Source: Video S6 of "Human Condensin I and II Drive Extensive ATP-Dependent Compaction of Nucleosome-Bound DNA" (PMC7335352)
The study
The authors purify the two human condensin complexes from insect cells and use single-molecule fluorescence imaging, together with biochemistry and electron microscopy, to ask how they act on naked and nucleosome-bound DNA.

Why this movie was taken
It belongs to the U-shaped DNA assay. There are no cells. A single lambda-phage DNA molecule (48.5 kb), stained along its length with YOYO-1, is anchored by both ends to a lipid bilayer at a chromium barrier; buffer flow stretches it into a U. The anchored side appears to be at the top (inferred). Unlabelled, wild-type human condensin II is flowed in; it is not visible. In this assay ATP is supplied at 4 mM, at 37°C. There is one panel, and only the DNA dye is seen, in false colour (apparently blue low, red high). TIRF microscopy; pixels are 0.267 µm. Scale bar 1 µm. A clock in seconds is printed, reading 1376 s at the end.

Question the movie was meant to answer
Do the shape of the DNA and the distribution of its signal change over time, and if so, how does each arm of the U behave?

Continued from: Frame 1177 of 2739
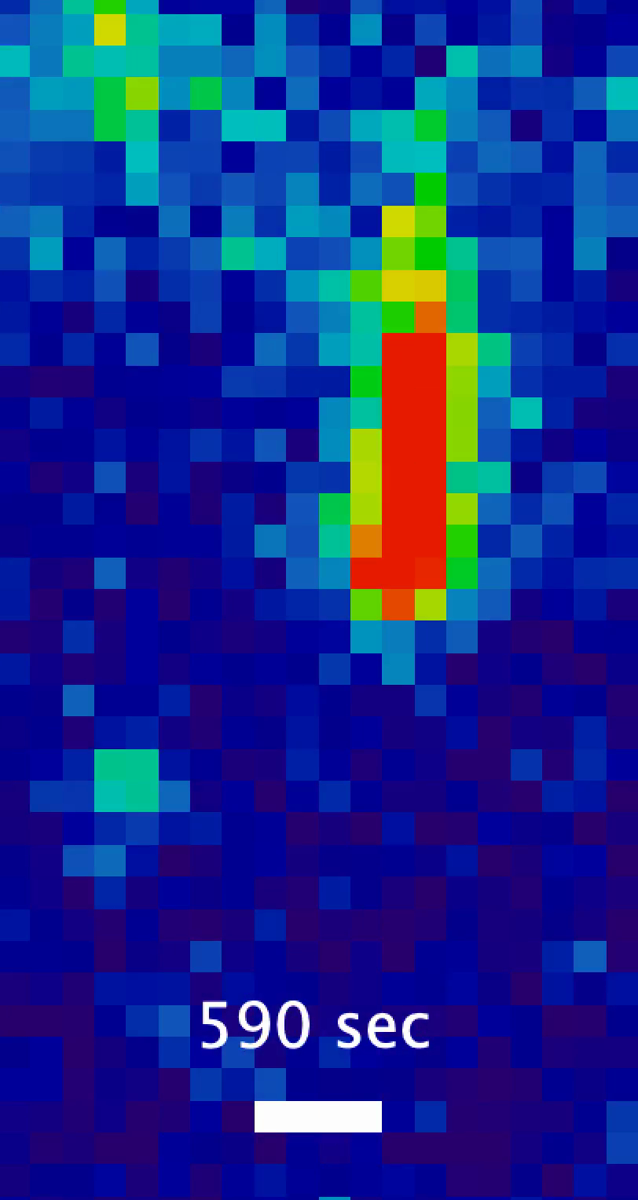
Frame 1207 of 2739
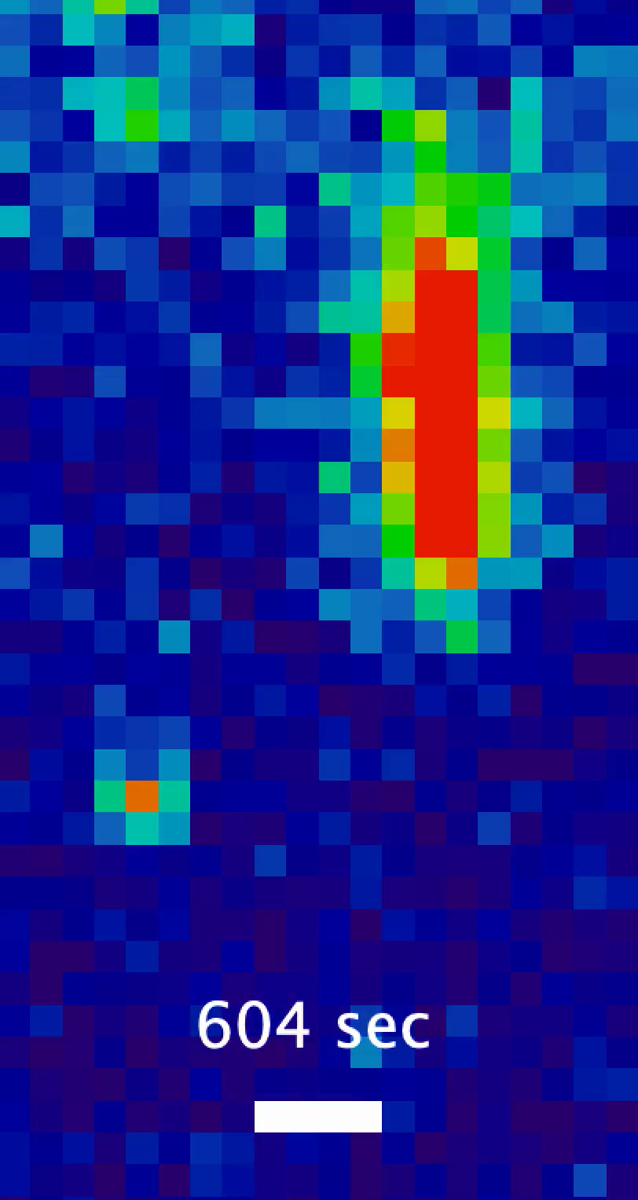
The DNA stays in the compacted rod for another 14 s, which supports a held loop or bundle rather than active, large-scale reeling by condensin II. The dense part remains about 2 to 2.4 µm long. Its tip ends only about 0.3 µm closer to the anchors, and its sideways wobble is similarly small, within thermal and flow-driven motion. The downstream creep noted earlier does not continue. The rod's upstream end lies up to half a micrometre nearer the anchors from 592 s, but it fluctuates too much to show that DNA was drawn in. The display is saturated along the core, so a slow gain of DNA there could be missed.

The separate cluster brightens and dims within seconds while staying in place, probably because membrane-held DNA moves slightly in the TIRF field. Its changes are not matched by the rod, so they do not suggest DNA exchange. The DNA still connects only to the right side of the barrier, and no left arm has returned.

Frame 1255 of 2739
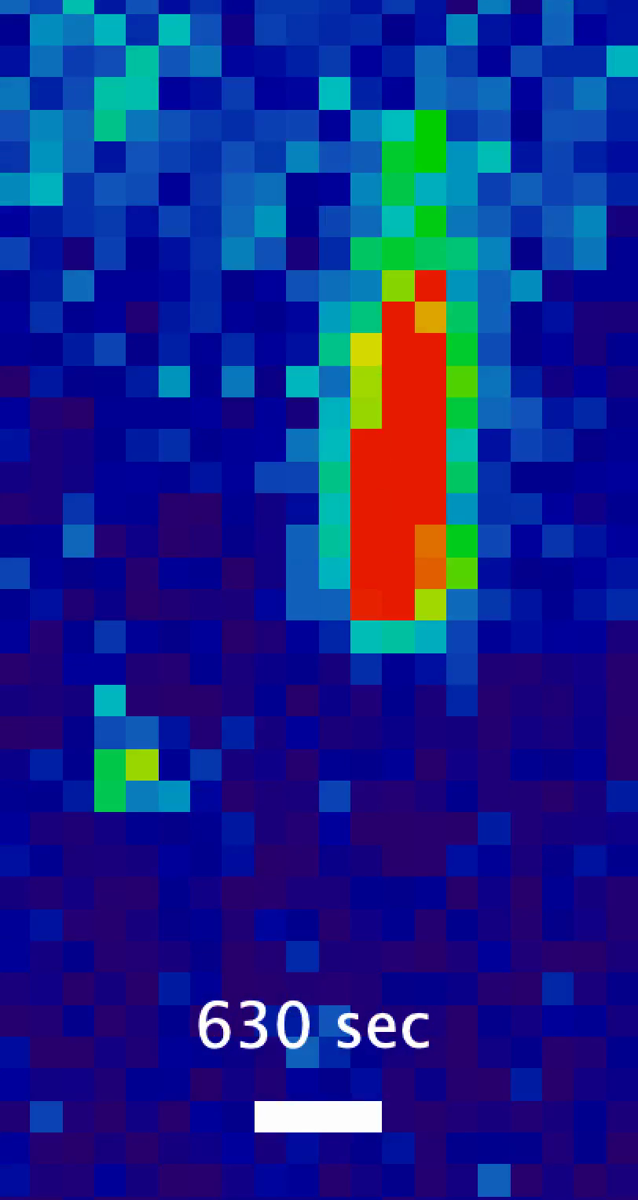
The compacted rod is holding without progressive growth or shortening, now more than 150 s after it formed, so condensin II is probably retaining a loop or bundle rather than reeling in large amounts of DNA. The rod's downstream tip stays within about 0.3 µm. Its densest stretch contracts from about 2.4 to 1.9 µm by 622 s, mainly as its upstream part dims, then re-extends to nearly 3 µm by 630 s. That reversal fits DNA breathing in flow or moving in the TIRF field better than stepwise gain. The clipped signal still hides any slow accumulation.

At 630 s the rod leans slightly and thinner DNA runs from its upstream end toward the right anchor, so that connection persists. No DNA is visible on the side where the left arm once ran. The separate cluster flickers in place independently, again giving no sign of DNA exchange with the rod.

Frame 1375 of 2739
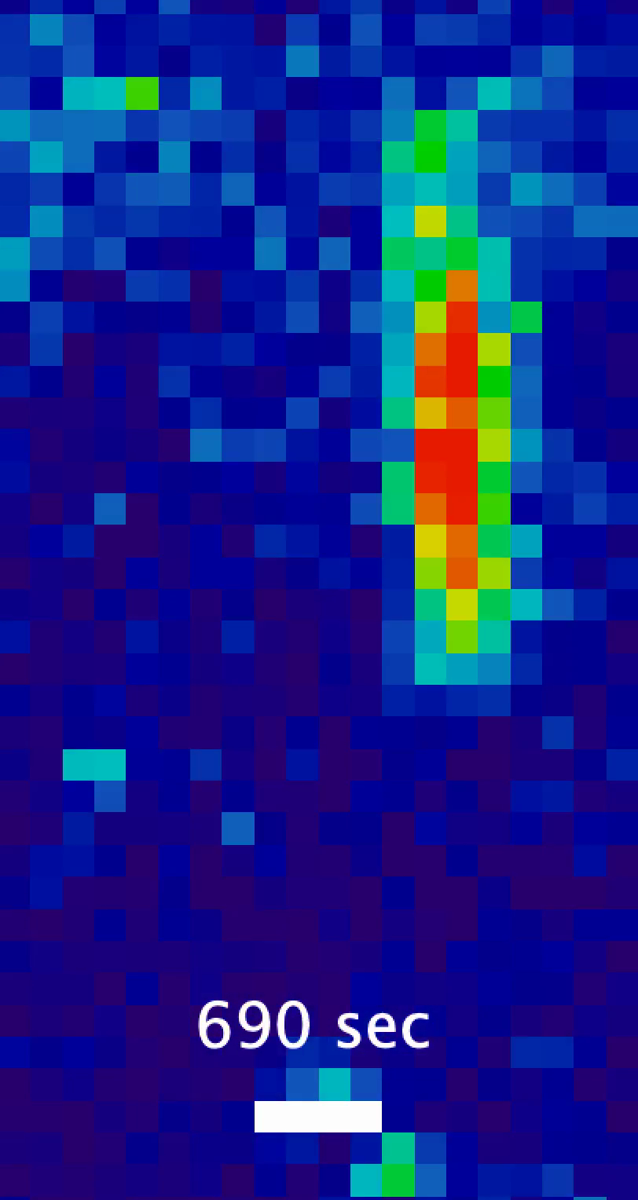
The compacted rod persists for another 60 s without net shortening, so condensin II still appears to be holding a loop or bundle rather than reeling in DNA at a visible rate. The downstream tip draws back by about 0.5 µm by 660 s and re-extends within 10 s. By 690 s it ends only about 0.3 µm farther downstream than at 630 s, in a fainter taper. Such reversals fit DNA coiling and straightening in flow.

The rod's lean is gone, and it now lies in line with the thinner DNA leading to the right anchor, a path seen more continuously at 690 s. Its core, no longer clipped along its whole length, is narrower and less dense then. The held DNA may be stretching or loosening slightly, but one dim time point could also be movement away from the TIRF surface.

The fixed dye patch at the left of the barrier briefly brightens in place, but no dye joins it to the rod, so it gives no evidence of a left arm feeding the compacted DNA.

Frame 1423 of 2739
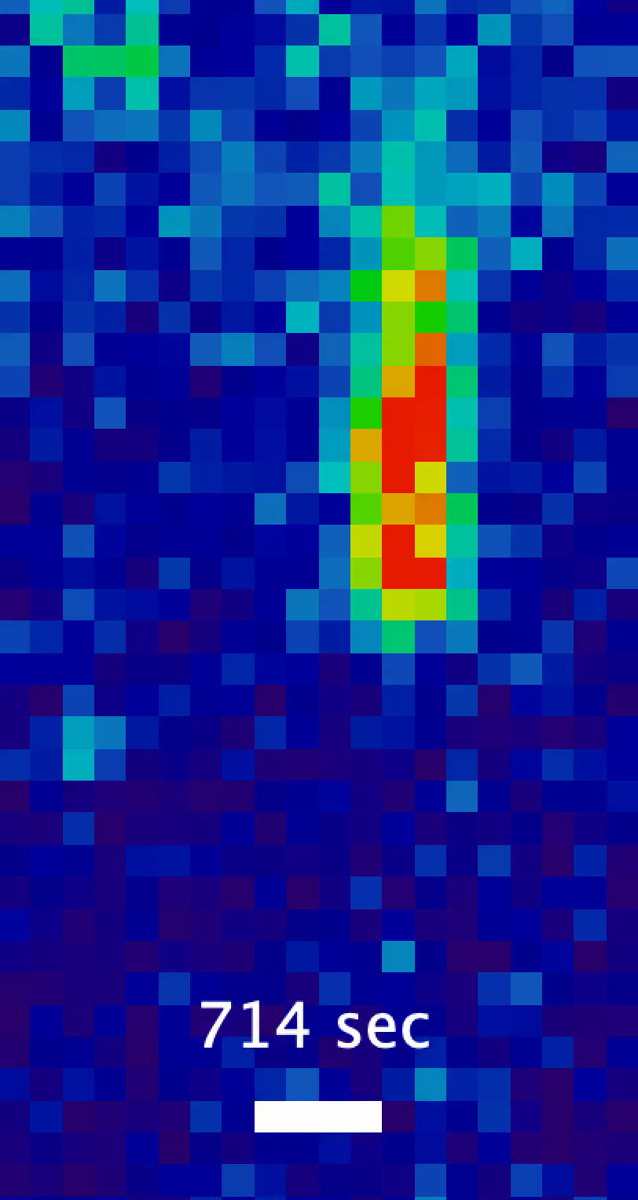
The DNA is still held as a compact rod, and condensin II shows no steady reeling. The loosening suggested at 690 s did not last: by 692 s the rod's tip has drawn back about 0.5 µm and its core is dense again. At 698 s the densest DNA lies nearer the anchors; by 704 to 706 s it has collected at the downstream end, with thinner DNA leading toward the right anchor. By 714 s it spreads upstream again as an uneven core, and the tip is about 0.3 µm nearer the anchors than at 690 s.

This back-and-forth probably reflects coiled DNA redistributing under flow within a held loop or bundle, rather than one-way loop growth. The rod and the separate cluster both brighten at 692 s and dim at 698 s, so a brief focus change may contribute there, although the two do not vary together over the interval as a whole. Only the right-side connection is visible.

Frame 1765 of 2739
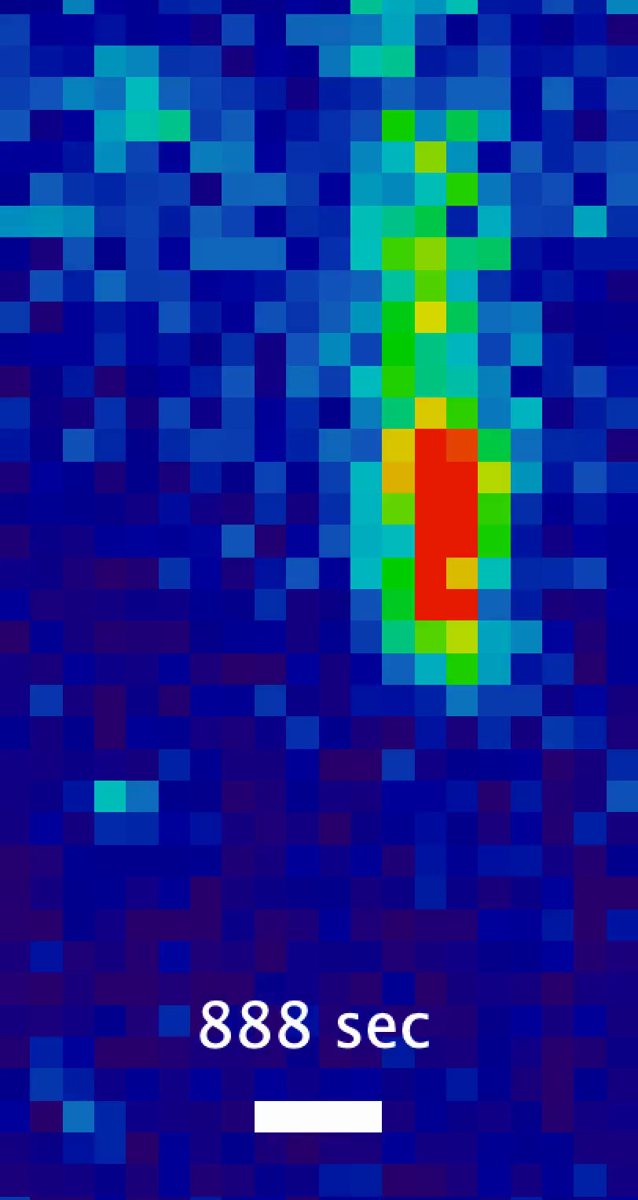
Condensin II still appears to hold the DNA in a compact state, more than 400 s after the rod formed, with no sign of sustained reeling. The rod first shortens: by 772 s its dense core has contracted from about 2.7 to 1.6 µm and its tip has drawn back about 0.5 µm. It has re-elongated by 802 s and is dense to its tip again at 830 s, so that contraction was reversible.

The clearest change is abrupt and comes between about 874 and 884 s. The dense DNA, which had filled the rod, empties from its upstream half within a few images and collects in a core of about 1.5 to 1.7 µm at the downstream end, leaving roughly 2.5 µm of thinner, patchy DNA leading toward the right anchor. Probably upstream folds slipped and flow stretched that DNA, while coiled or looped DNA collected at the low-tension end, as briefly at 704 to 706 s.

The tip advances by about 0.3 µm at the same time. The fixed dye patch at the barrier moves by less than 0.1 µm, so this looks like slight real lengthening rather than drift, as expected if some held DNA was let out. No left arm is visible, so the DNA still connects only on the right.

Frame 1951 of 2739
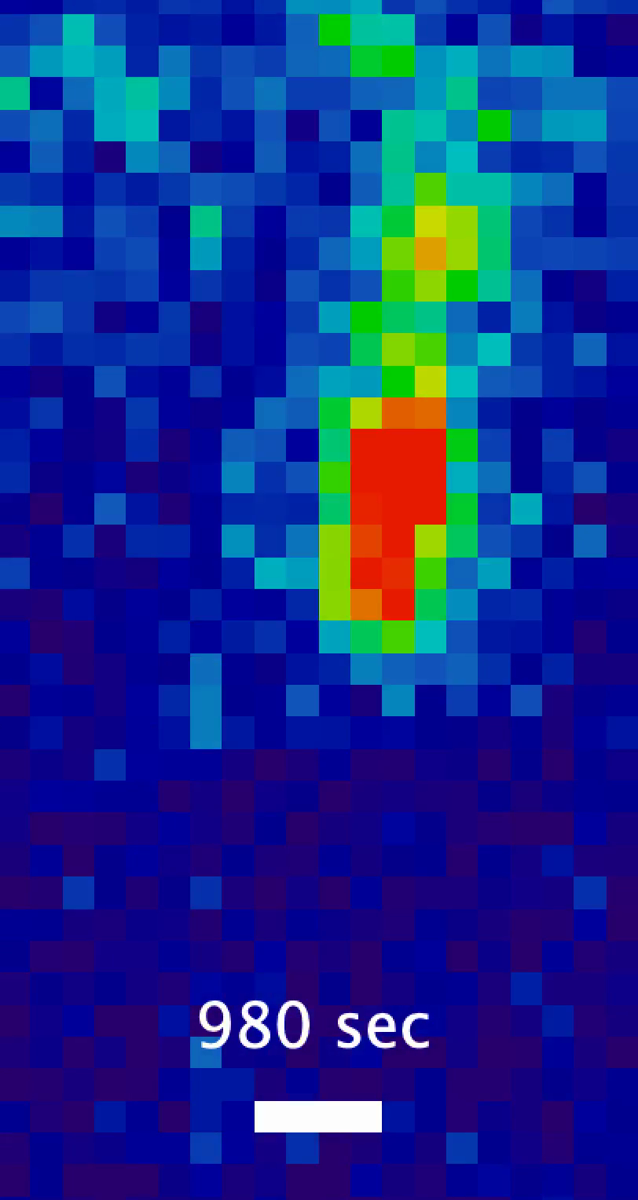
Condensin II still appears to hold the compacted DNA without sustained reeling. The rod's tip stays within about 0.3 µm over 92 s, and its core dims at 902 s, becomes broad and dense by 932 s, thins again by 966 s and partly recovers by 980 s. Such reversals fit a coiled loop or bundle breathing in flow or shifting in the TIRF field.

A second gathering of DNA is newly distinct. The upstream segment thickens at 932 s, and from 950 to 980 s a smaller patch persists about 1.7 to 2 µm upstream of the core. Another complex may be holding a small loop there, but slack coiling in the stem is equally possible, and the patch is weaker at the end.

At 966 s a faint, broken arc lies between the left of the barrier and the top of the stem. It appears in one image only, close to the chance level of the barrier's flickering glow, so it is weak evidence for an attached left arm. The separate cluster is now hard to distinguish from noise, so its nature remains unresolved.

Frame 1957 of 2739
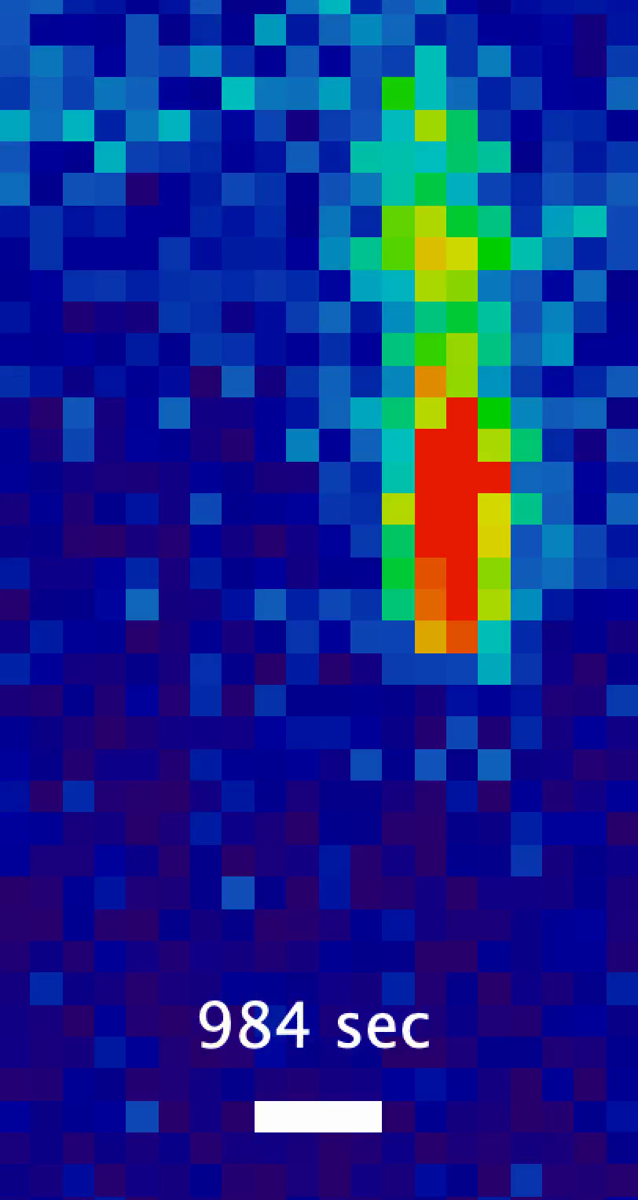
The compacted rod swings as a unit without opening or visibly gaining DNA, so condensin II still appears to be holding a loop or bundle. Within 4 s the dense core moves about 0.5 µm sideways, while the smaller upstream patch stays almost in place. This removes the rod's lean and brings it into line with the thinner DNA leading toward the right anchor, as expected if that segment flexes under thermal motion and flow.

The core is slightly narrower and its tip lies about 0.3 µm farther downstream, which fits mild straightening but is within earlier fluctuations. The upstream patch has recovered from its weakening and remains joined to the core by thinner DNA. Its persistence modestly favours a second held loop, though slack coiling is still possible.

No dye on the left repeats the arc of 966 s, so only the right-side connection is supported.

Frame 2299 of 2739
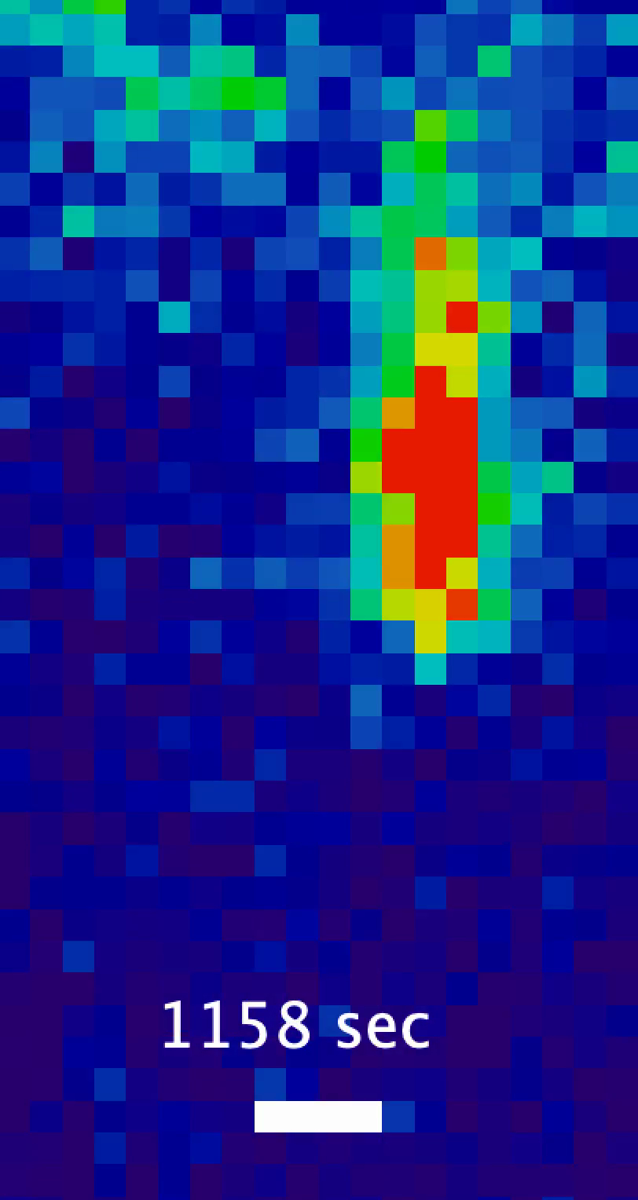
Condensin II still appears to hold the DNA in one compact bundle, which keeps rearranging rather than steadily shortening. By 1014 s the rod's tip draws back about 0.5 µm, and by 1042 s it has re-extended with a narrower core. By 1068 s the DNA has gathered into a broader, denser mass about 1.5 to 2 µm long, still compact at 1100 s. By 1158 s it has spread upstream again, with the tip almost where it was at 984 s. DNA coiling and straightening under flow within a held loop probably explains this. The upstream patch weakens, recovers and finally merges with the rod's upstream end, so a separate second loop is less well supported.

A bright dyed object arrives at the barrier on the left at about 1040 s, having first shown at the field's corner a few seconds earlier. It wanders along the barrier: it reaches the spot where the left arm once entered by about 1060 s and comes within roughly 1 µm of the stem's top at 1128 to 1130 s. The fixed patch is still faintly visible beside it, so this is an addition and not that patch stretching. It is probably another DNA molecule or fragment; a returning end of the lost left arm is possible but nothing links it to one. The faint trace near the stem at 1128 s therefore does not show a surviving left arm, and no arm measurably shortens.

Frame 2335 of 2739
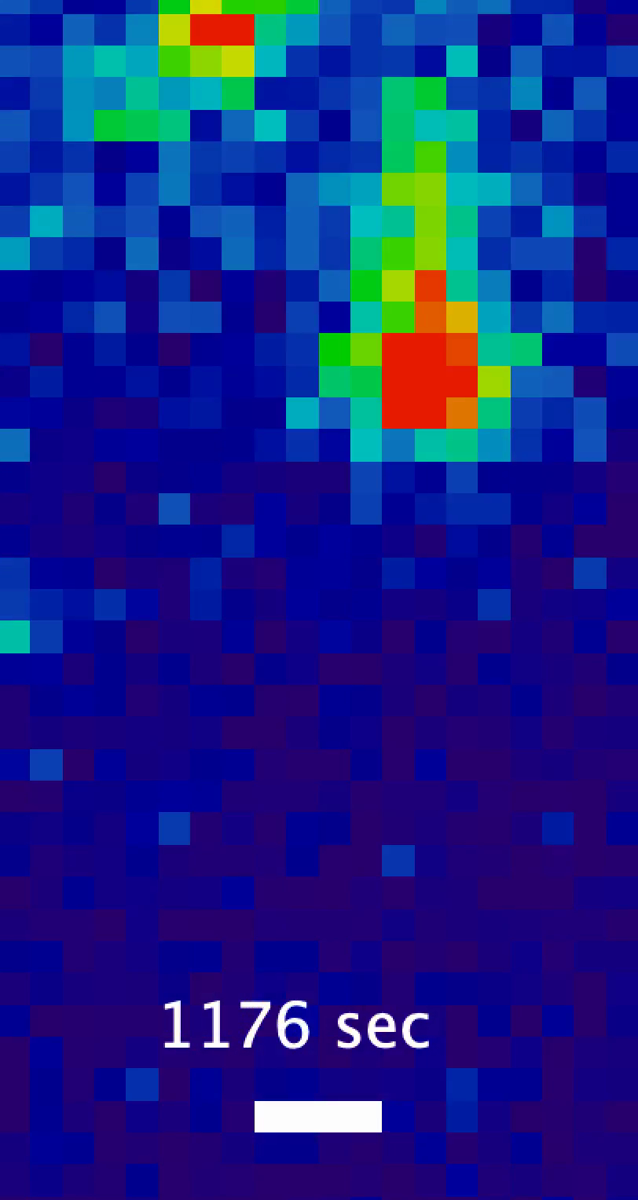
The compacted DNA abruptly rearranges, so the long holding phase is over. By 1168 s the dense rod has shortened to a core about 1 µm long, and a thinner strand with a brighter end has shot roughly 2.4 µm downstream of it within about 2 s. Flow has probably pulled out coiled DNA from a loop whose base condensin II still holds, as at 454 s, or part of the bundle has slipped free.

By 1170 s the strand is already faint, by 1172 s it is barely visible while the core stays put, and by 1176 s it has gone and the core lies about 0.9 µm nearer the anchors. The DNA's visible dye falls by about a quarter as the strand goes, and the core does not enlarge. That favours loss of the downstream DNA, for instance by dye-induced breakage, over its being reeled in; lifting out of the TIRF field is also possible.

Neither the top of the stem nor the fixed patch at the barrier moves upstream by a comparable amount, so the core's retreat is real. It is what would be expected if flow lost its grip on DNA trailing downstream and the remainder recoiled. The wandering bright object at the barrier shifts at the same time, but it has been mobile throughout and has no continuous link to the stem.

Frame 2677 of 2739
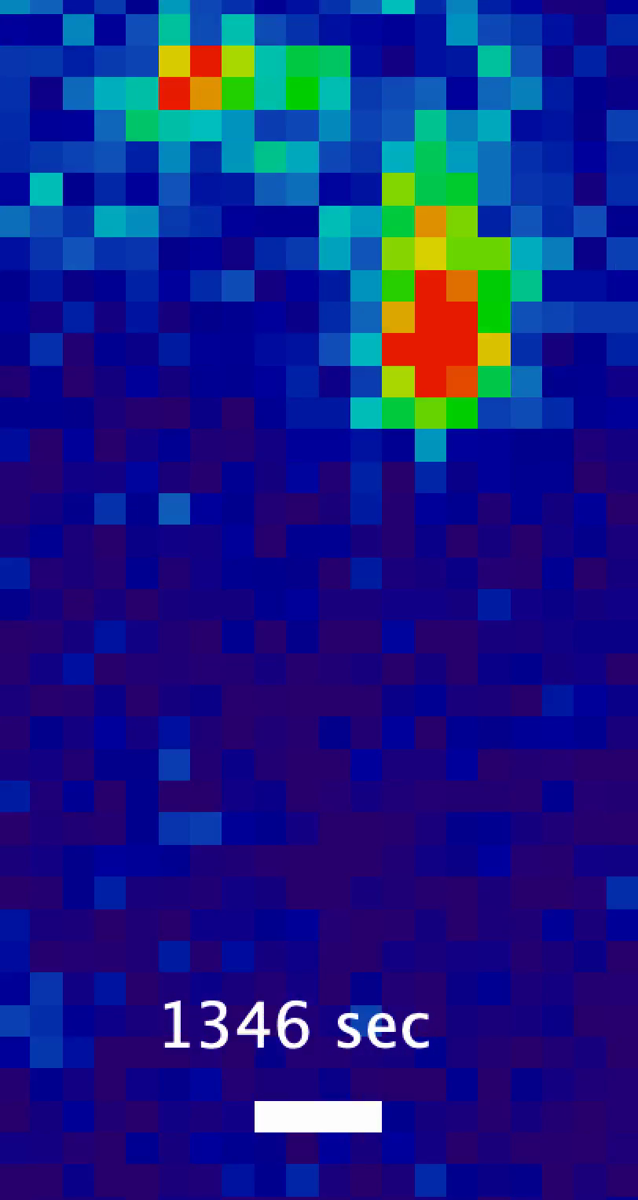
Condensin II still appears to hold the DNA in a short, dense bundle after the 1168 s rearrangement, and this shorter state lasts about 170 s. The thin downstream strand never reappears, and the DNA's visible dye stays roughly a quarter to a third below its level before the event. Earlier recoils that shortened the DNA as abruptly were followed by recovery of dye and length, so this change differs: loss of the downstream DNA by breakage is now more likely than recoil into the bundle or a brief exit from the TIRF field. The clipped core signal could still hide some recoiled DNA, but the core is no larger than before.

The core is still flexible: it lengthens from about 1 to nearly 2 µm by 1262 s, then shortens again by 1290 s and stays near 1 to 1.3 µm. This fits coiled DNA stretching and recoiling better than steady reeling.

The bright object at the barrier keeps wandering: it comes within about 1 µm of the stem between 1200 and 1280 s, then moves away again. The faint dye toward the stem at 1320 and 1346 s belongs to it or lies beside it, so it does not show a surviving left arm. Neither arm measurably shortens to identify a supplier.

